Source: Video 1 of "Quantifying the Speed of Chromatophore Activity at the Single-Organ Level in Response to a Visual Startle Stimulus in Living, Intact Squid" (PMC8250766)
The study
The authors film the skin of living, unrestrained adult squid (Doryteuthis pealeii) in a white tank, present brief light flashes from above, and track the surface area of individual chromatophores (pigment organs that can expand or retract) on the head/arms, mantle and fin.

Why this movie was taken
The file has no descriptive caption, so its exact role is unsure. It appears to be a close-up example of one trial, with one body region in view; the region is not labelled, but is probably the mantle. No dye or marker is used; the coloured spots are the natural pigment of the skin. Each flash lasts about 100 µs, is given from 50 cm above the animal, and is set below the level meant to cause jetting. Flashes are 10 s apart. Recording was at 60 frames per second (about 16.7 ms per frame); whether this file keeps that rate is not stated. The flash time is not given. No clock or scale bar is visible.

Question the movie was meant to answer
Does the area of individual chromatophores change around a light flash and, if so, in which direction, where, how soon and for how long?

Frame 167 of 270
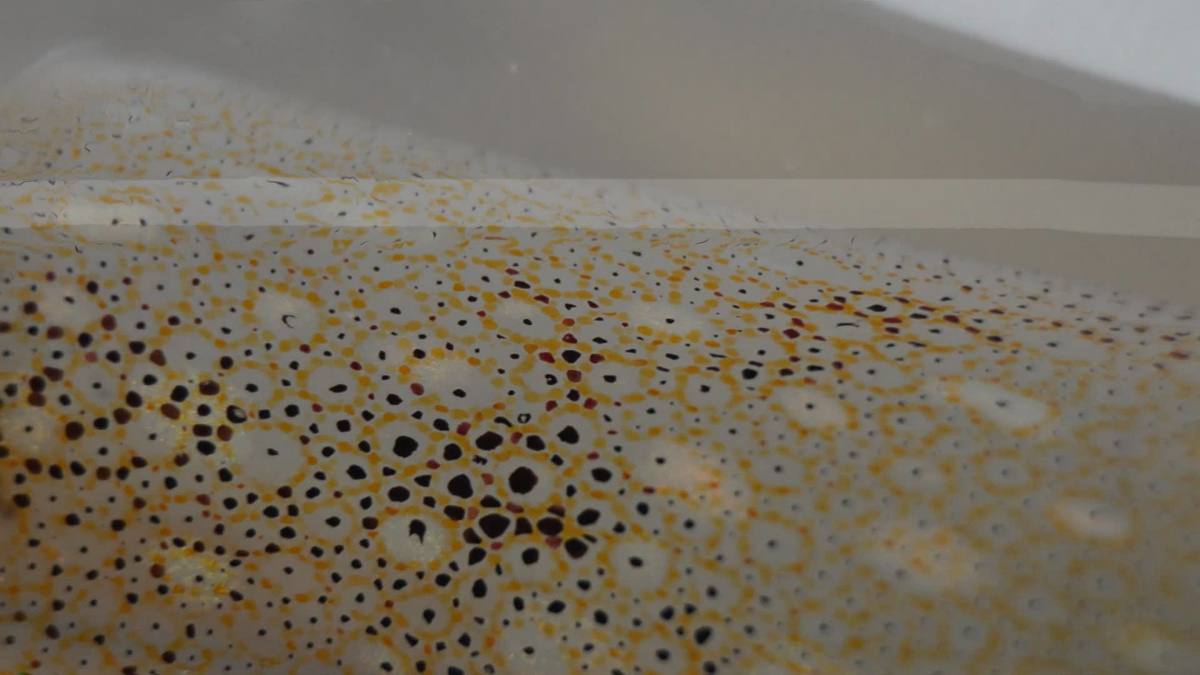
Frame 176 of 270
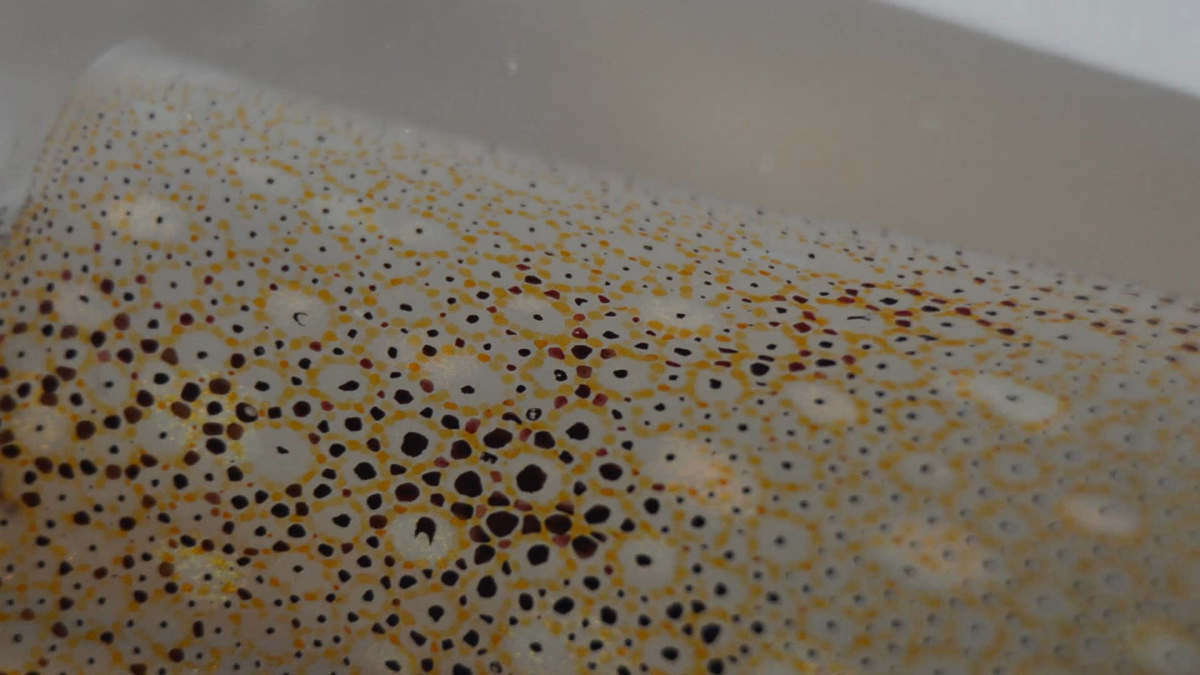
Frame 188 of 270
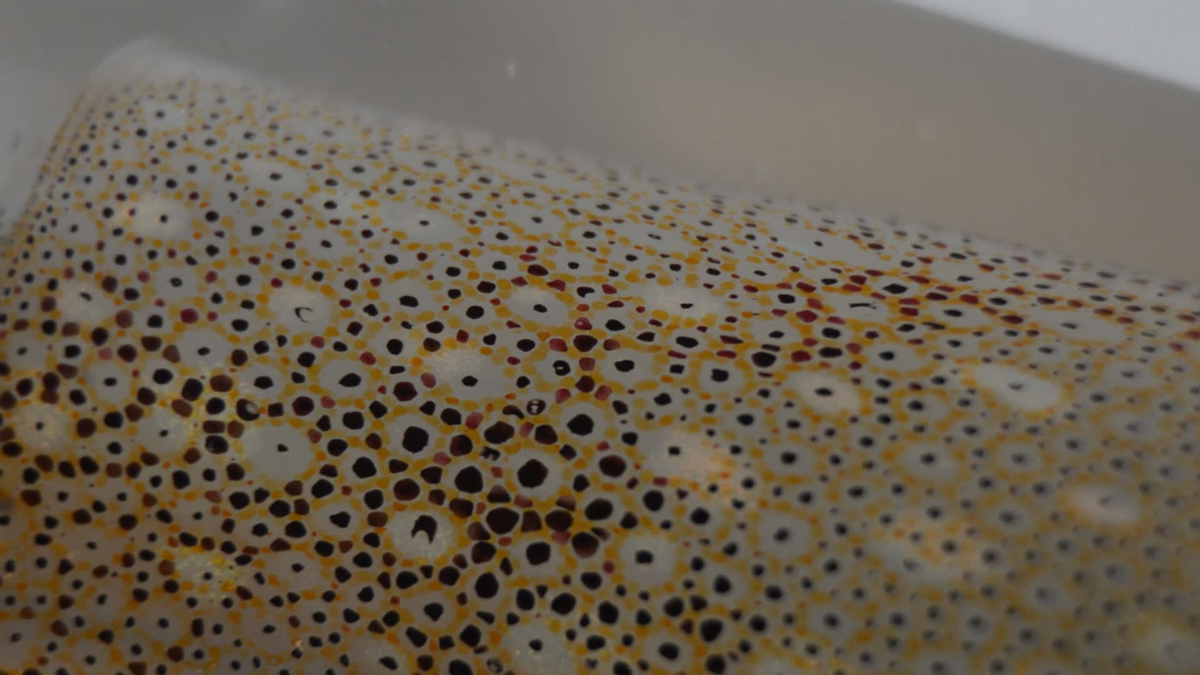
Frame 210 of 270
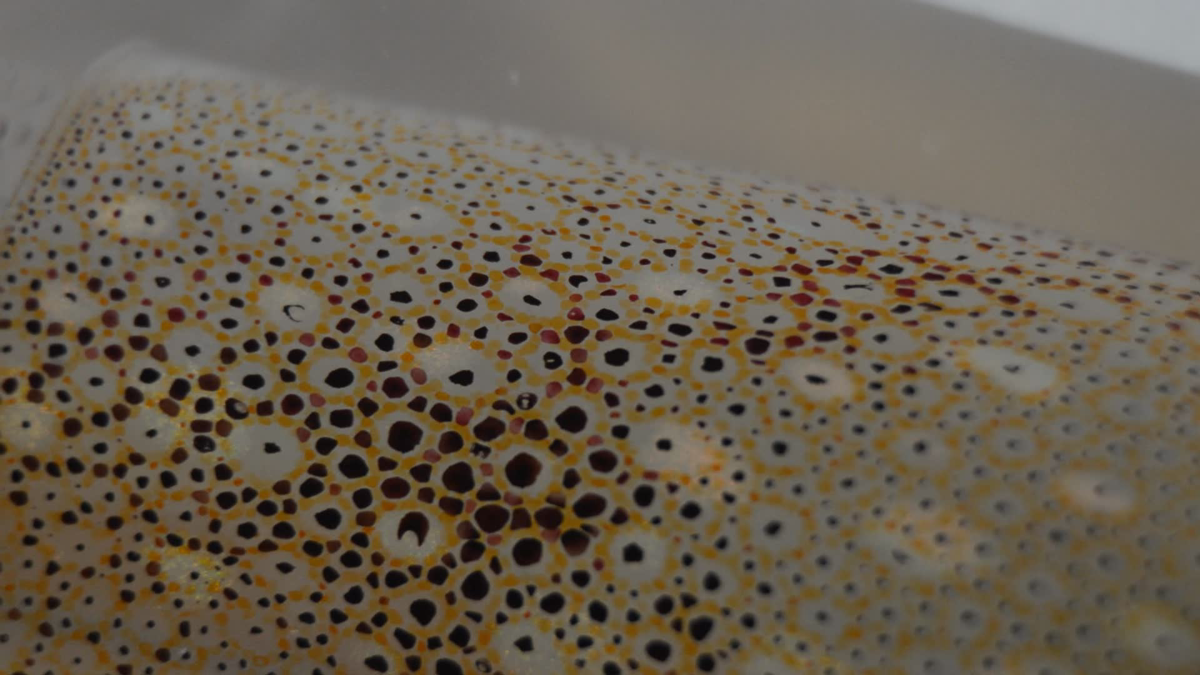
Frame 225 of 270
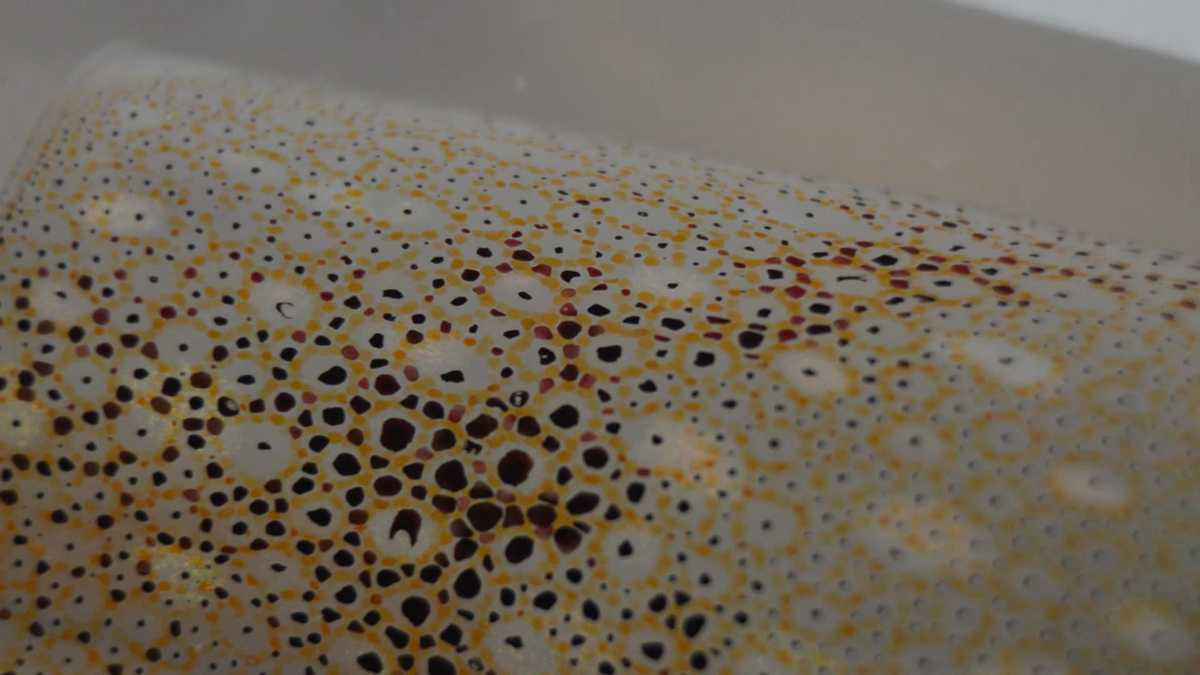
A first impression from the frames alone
Patch-centre organs open after their neighbours and stay open past the neighbours' peak. Seen: at frames 185-193 the brown sac inside the iridescent patch above the cluster is still small and irregular, although surrounding brown and red organs are already wide. It becomes a large disc only around frames 200-208. The organ in the pale patch beside the cluster is still a dot near frame 200 and is clearly enlarged by 208-210, when outlying organs are already closing. The notes describe late growth of the largest open discs, but these began small, so being stretched already cannot explain their delay. Inference: the isolated territory-centre organs may form a separate motor class, with later drive, a higher recruitment threshold or slower mechanics. In cephalopods generally, chromatophores are added between existing ones as skin grows, so widely spaced organs may be the oldest.

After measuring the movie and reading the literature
Isolated squid pigment spots open slightly late
In one film of a squid darkening after a flash, 18 of 19 widely spaced brown pigment organs opened later than same-sized neighbours, typically by about one camera frame (15 milliseconds), but a second film showed no such lag and the cause is untested.

Two limits come first. Nothing here tests motor nerves or muscle mechanics, and the only other film that could repeat the finding does not.

Squid skin is a mosaic in which a lone brown chromatophore may sit in a clear or reflective territory, ringed by smaller organs; this is already described for the species. The first reader saw lone organs open late after the flash.

The file is stretched about eightfold by interpolation, so I used only the camera frames, at multiples of eight. The flash is at 160 and darkening peaks at 200. The organ above the cluster is 141 px at 192, 237 at 200 and 297 at 208, clearly late. The organ beside the cluster is late too but already 85% open at 200, so that detail was overstated.

Of 480 responding organs, 22 are strongly isolated; they reach half-maximum at 65 ms against 48 ms for the rest. Matched to near neighbours for starting and final area, 18 of 19 lag, by a median 15 ms. The lag grows with isolation and is present at a quarter of the rise. Two other thresholds and a threshold-free measure agree.

Several results narrow this. The lag is 23 ms (12 of 12) in the area holding the dark blotch but under 5 ms (18 of 20) elsewhere, less than a frame; that contrast was not formally tested and is mixed up with starting size. Peaks are later in only 58%, and organs are no more open at 224, so 'stay open' is barely supported. Plain territories lag as well as iridescent ones, yet a bright surround is itself a predictor of late rise. In Video 2, 70 isolated organs show no matched lag, and unmatched they are slightly early, although few there are widely isolated. Neighbouring organs may share motor neurons, so they are not independent samples.

Seen, then: a one-frame lag in isolated organs of one trial. Inferred only: weaker fast startle drive plus slower pattern drive within a blotch. Slower mechanics of older organs is nearly as likely, and a masking retraction response is possible. I leave the interpretation open.

The source paper's text and Figure 3 average organs by region and never split them by spacing; its supplementary figure images could not be viewed. The nearest known paper gives the anatomy and others the motor-unit framework; what remains new is the timing difference alone. It needs many flashes at high speed, in pale and blotched skin of the same animal.

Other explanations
(a) Slower mechanics of older or differently built organs under the same nerve signal: about 30%. For: lag grows with isolation; onset and peak both late. Against: lag is small outside the blotch; not removed by size matching; absent in Video 2.
(b) Opposite (retraction) response in organs already open, delaying expansion: about 12%. For: the paper reports retraction of expanded organs; larger-at-start organs lag most (+24.0 against +4.5 ms); the largest organ dips about 2% (626 to 612 px, frames 176-192). Against: neighbours of equal starting area do not lag equally; the two patch organs named by the reader show no dip.
(c) Mechanical tug-of-war with neighbours that contract first: about 10%. For: spatial arrangement. Against: no clear dip in most centre organs; not directly tested.
(d) Measurement artefact (interpolation, glare or bright surround, segmentation, blur): about 8%. For: surround brightness also predicts half-time. Against: camera frames only; four measures agree; plain territories lag too.
(e) Chance of this trial, such as a spontaneous blotch change near the flash: about 5%. For: one trial, no repeat, dependent neighbours. Against: consistent in 18 of 19.

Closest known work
Nearest: PMC6397165 (opened, passages): D. pealeii 'discoid units', one large central brown chromatophore ringed by smaller yellow, red and brown ones, and iridophore patches beneath. Same anatomy. Left as new: only the startle timing difference between isolated and ring organs in one trial.
PMC8250766 (source, opened): same flash response, averaged; no centre-ring comparison.
PMC13345625 (opened, passages): motor units spanning several organs, several inputs per organ, colour linked to age, in Sepia and Euprymna; gives the framework; the passages read show no flash lag of isolated organs.
PMC3069962 (opened, passages): pattern 'feature' and 'background' areas of Sepioteuthis differ in motor-driven oscillation; differs in being slow oscillation, not flash onset.
PMC12303566 (opened; keyword search for latency, larger chromatophores, delay, wave: no match): tracking pipeline.
PMC5331055 (not opened beyond title and opening): SpotMetrics software.
Older nerve-muscle work was not reachable, so the search is incomplete.

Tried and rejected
Size as sole cause: rejected by matching. Segmentation threshold: rejected. Spatial gradient: near-neighbour matching and local-residual correlation (rho 0.28, p=3e-10) keep the effect. Iridescent patch as a requirement: rejected, plain territories lag too, though surround brightness is an independent predictor. Longer opening: not supported at 224. Repeat in Video 2: negative; enlarged crops there showed no consistent late organ. Video 4: inspected, not a lag test. Not run: formal inside-against-outside interaction test; other trials of this skin (not supplied). Tracking back across 152-160 failed, so baseline is frames 160 and 168 only.

